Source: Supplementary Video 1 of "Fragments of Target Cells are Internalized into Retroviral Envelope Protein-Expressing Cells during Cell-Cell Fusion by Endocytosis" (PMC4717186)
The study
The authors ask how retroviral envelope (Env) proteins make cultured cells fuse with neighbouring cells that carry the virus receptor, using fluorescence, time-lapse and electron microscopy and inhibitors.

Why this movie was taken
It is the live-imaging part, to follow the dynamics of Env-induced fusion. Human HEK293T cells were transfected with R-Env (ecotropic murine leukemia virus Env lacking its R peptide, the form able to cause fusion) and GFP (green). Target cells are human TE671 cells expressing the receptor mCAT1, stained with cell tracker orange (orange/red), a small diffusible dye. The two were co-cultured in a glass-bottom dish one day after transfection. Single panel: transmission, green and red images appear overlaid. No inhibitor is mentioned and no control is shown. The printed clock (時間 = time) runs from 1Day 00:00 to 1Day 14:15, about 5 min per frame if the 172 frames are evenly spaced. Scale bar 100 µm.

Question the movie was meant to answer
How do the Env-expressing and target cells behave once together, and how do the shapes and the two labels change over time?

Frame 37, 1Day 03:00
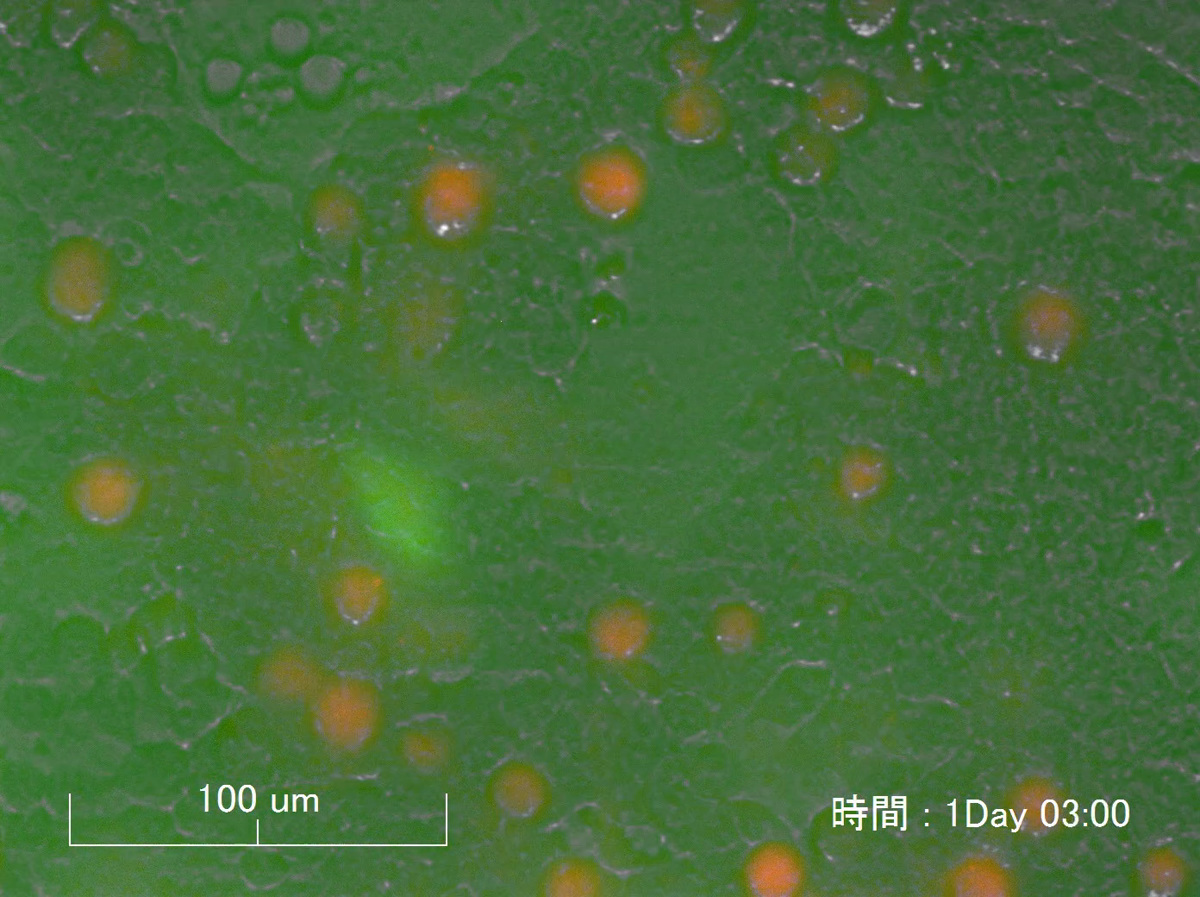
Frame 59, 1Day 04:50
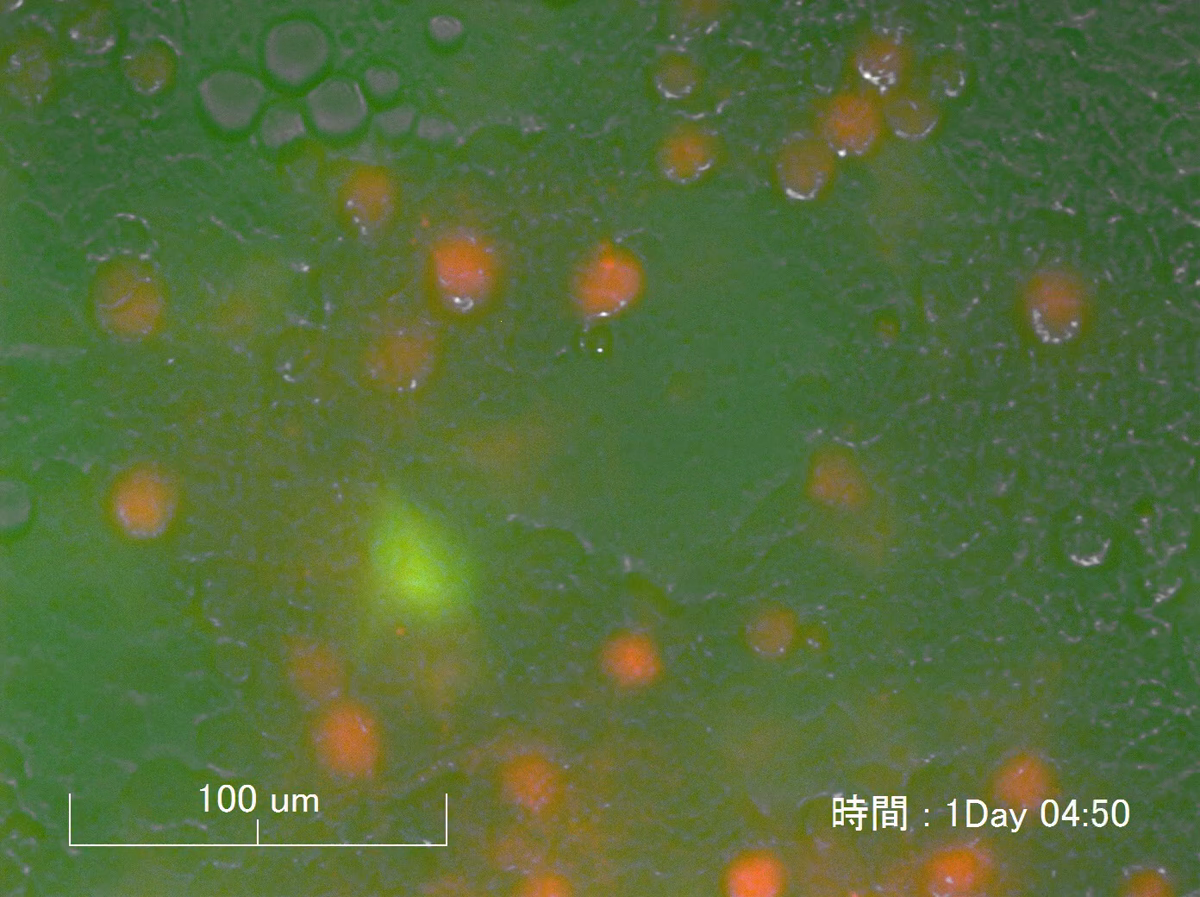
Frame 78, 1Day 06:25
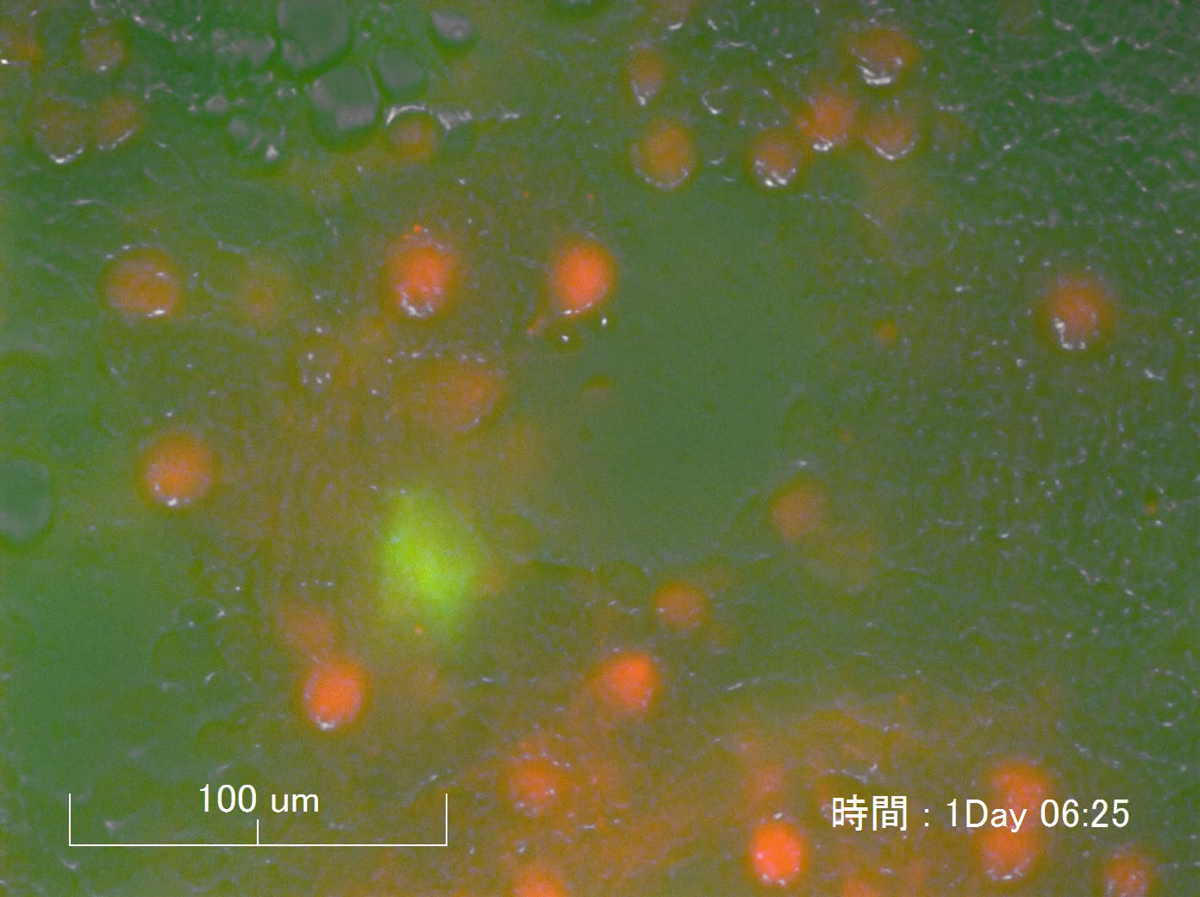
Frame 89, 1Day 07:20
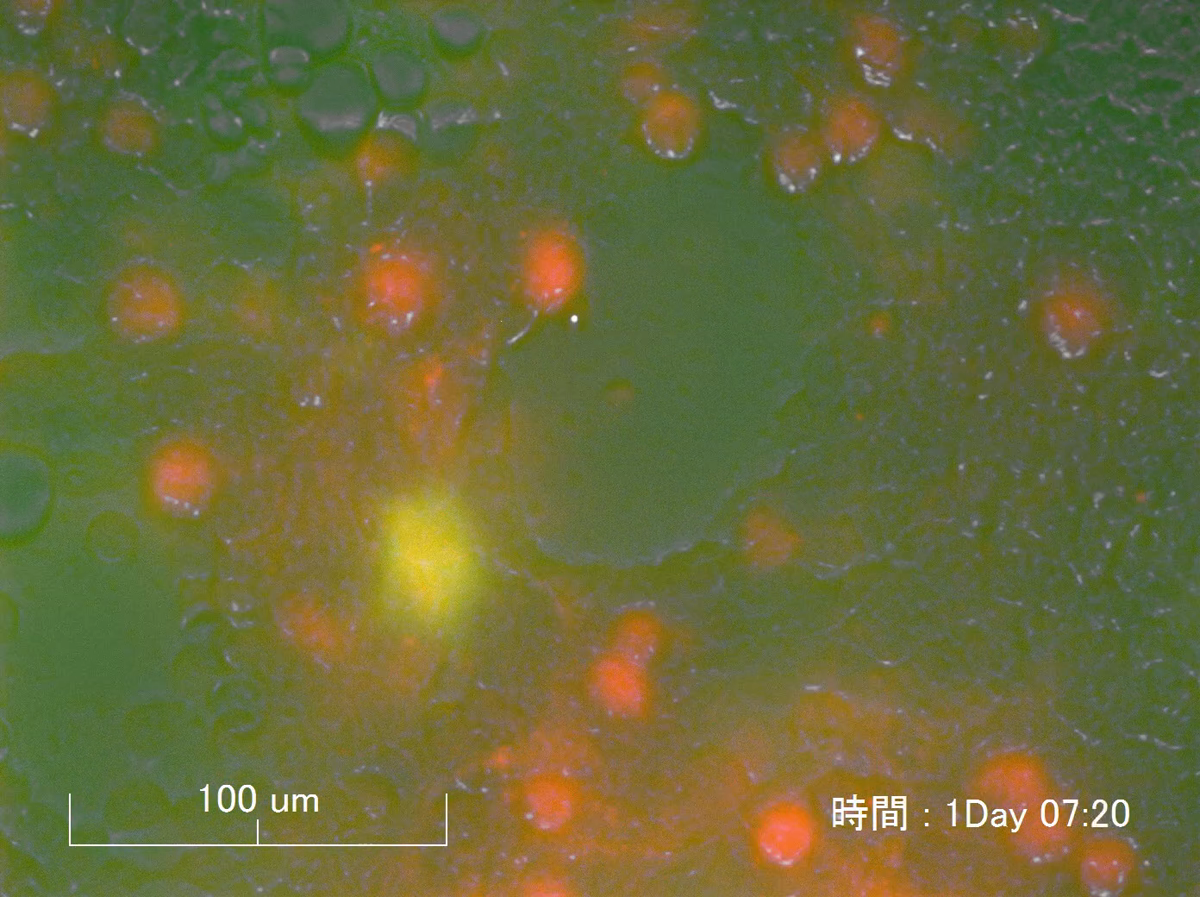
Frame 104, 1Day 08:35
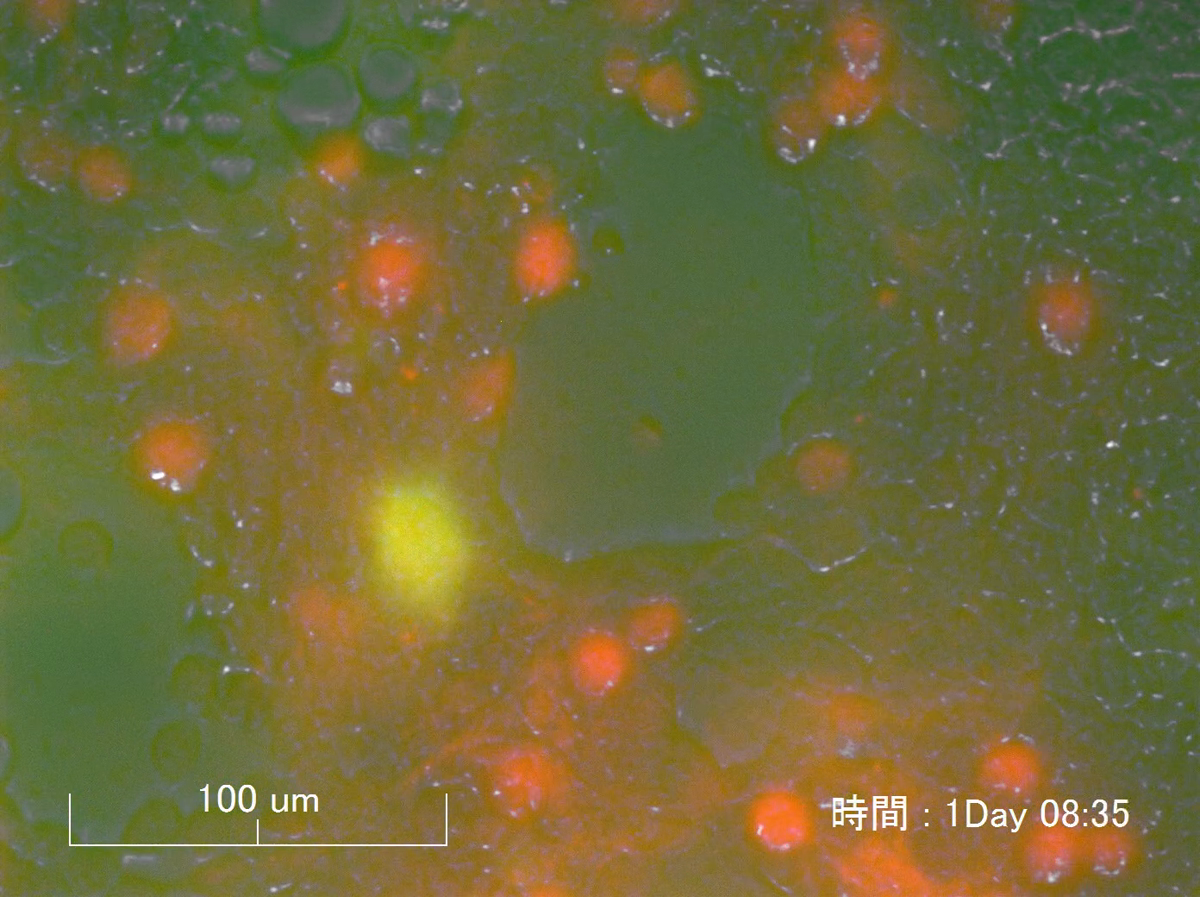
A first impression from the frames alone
Protein-sized content exchange comes before collapse of the target's round shape. Seen: in both events a tracker-only round target gains abundant GFP within one frame interval while still round, and the GFP-rich partner dims. The target then elongates and is absorbed over the next 10-15 min. Known: GFP cannot cross gap junctions, so a wide pore must be open. Inference: pore widening and body merger may be separate steps, with the target's rounded cortex holding shape until it yields. Absorption runs toward the Env-bearing cell both times, so which cell keeps its shape may depend on cortical tension or adhesion. Only two events are clear.

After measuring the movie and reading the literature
Contents mix before fusing cells merge
In two of two clear events, both involving one green cell, a round red cell filled with green protein from that neighbour within one 5-minute frame while still round and was then drawn into it, a sequence the paper already describes and pictures.

The missing tests come first: there is no second movie, non-fusogenic time-lapse, inhibitor, actin marker, z-stack or faster sampling, so nothing about what holds or releases the target's shape can be tested here.

What is seen is real, in 2 of 2 clear events, both into one green cell. A tracker-labelled round target turns from orange to yellow between consecutive frames (39-40 and 81-82), then is drawn upward and merges. In the green channel the target's disc fills while the neighbour dims. Target green excess rises from 5.4 to 30.7 and from 3.2 to 41.8; the neighbour loses 25% and 28%. The same measure gives +29.6 and +43.3 at the events, while none of 1,274 background target-frame pairs exceeds 8. The detector supplying those pairs missed the events themselves; the separate whole-field scan found both as its largest rises, with some small peaks unviewed.

Both targets are still round at GFP entry, with aspect ratios of 1.14-1.20; a measured elongation follows in event 2 only (1.45-1.48), because event 1's outline merges with its partner. Several measurements count against a clean two-step reading. Event 2 had moved about 6.6 um toward its partner in the frame of GFP entry, with green raised between the cells. Event 1's circularity had already slipped from 0.85 to 0.80. Its donor gained no measurable red, and in event 2 59k of the donor's 167k green loss lies outside the target disc. The delay is bounded only below about 10 minutes. A protein needs a small opening and a cell body a broad neck, so this order is expected of any widening pore (inference).

The direction of absorption, 2 of 2 toward the GFP cell, cannot be assigned to Env: it is one spread cell taking in two round ones. In spike/ACE2 fusion it is the round fusogen-bearing cells that flatten afterwards.

The sequence is in the source paper. Its Results state contact, colour change, then merging; Figure 2B is event 1 at 0-15 minutes; Figure 7 draws mixing in still-round cells before merging. Figure 1 gives end-point controls without time order. Separate pore and expansion stages are known for other fusogens. What remains new is a second event and numbers, not biology. I score it low.

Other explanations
(1) Overlying GFP cell: about 0.03. Against, 2 of 2: green fills the target's disc as the donor dims in place. No z data, so not formally excluded.
(2) Scaling, focus or repeated frames: about 0.01. Against: whole-frame green mean steady (109.83->109.60; 107.08->107.07); none of 1,274 background pairs rises above 8.
(3) Cortex actively holds the target's shape (addition to the main explanation): about 0.10. For: roundness at entry, 2 of 2. Against: E2 translocation in the same frame; dwell of one frame. Untested.
(4) Env directs absorption: about 0.05. 2 of 2 run toward the GFP cell, but it is the same cell, and spread against round is fully confounded. Spike/ACE2 cultures have the round fusogen cell flattening after fusion.
(5) Gap junction or nanotube: below 0.02. GFP is too large for gap junctions (established); whole-body merger follows.

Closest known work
Nearest: PMC4717186 (opened): same movie, same order in words, Figure 2B and Figure 7. Left as new: numbers for donor loss and shape, and a second event; no new biology.
PMC10507024 (passages opened): spike/ACE2 fusion by 4D live confocal; times mCherry entry and visible pore and follows widening; double-labelled 'semi-fusion' mononuclear cells. Same staging, better resolved; different fusogen, round cell on the fusogen side.
PMC2646142 (passages opened): stable pores (calcein/EGFP assay) separated from later expansion; reviews two-stage microfusion/macrofusion; population assay, reovirus proteins.
PMC3970140 (passages opened): HIV-1 Env fusion stages with dynasore-sensitive pore expansion; fixed dye transfer.
PMC5823155 (abstract only): flow and FRET quantification, no shape order.

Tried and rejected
More events: whole-movie scan gave only these two; lesser peaks inspected were glints or movement, some unviewed. Automatic detection of event targets failed to recover E1 and E2, so it was used only for background spread. Slow-dye idea: the target lost only 13% (E1) and 25% (E2) of red excess; possibly bound dye, GFP bleed-through (donor red excess 2.9 at green excess 13.8 in frame 20) or sequential channel capture, so not claimed. Literature searches in checks gave no closer MLV Env live-imaging paper than the source.

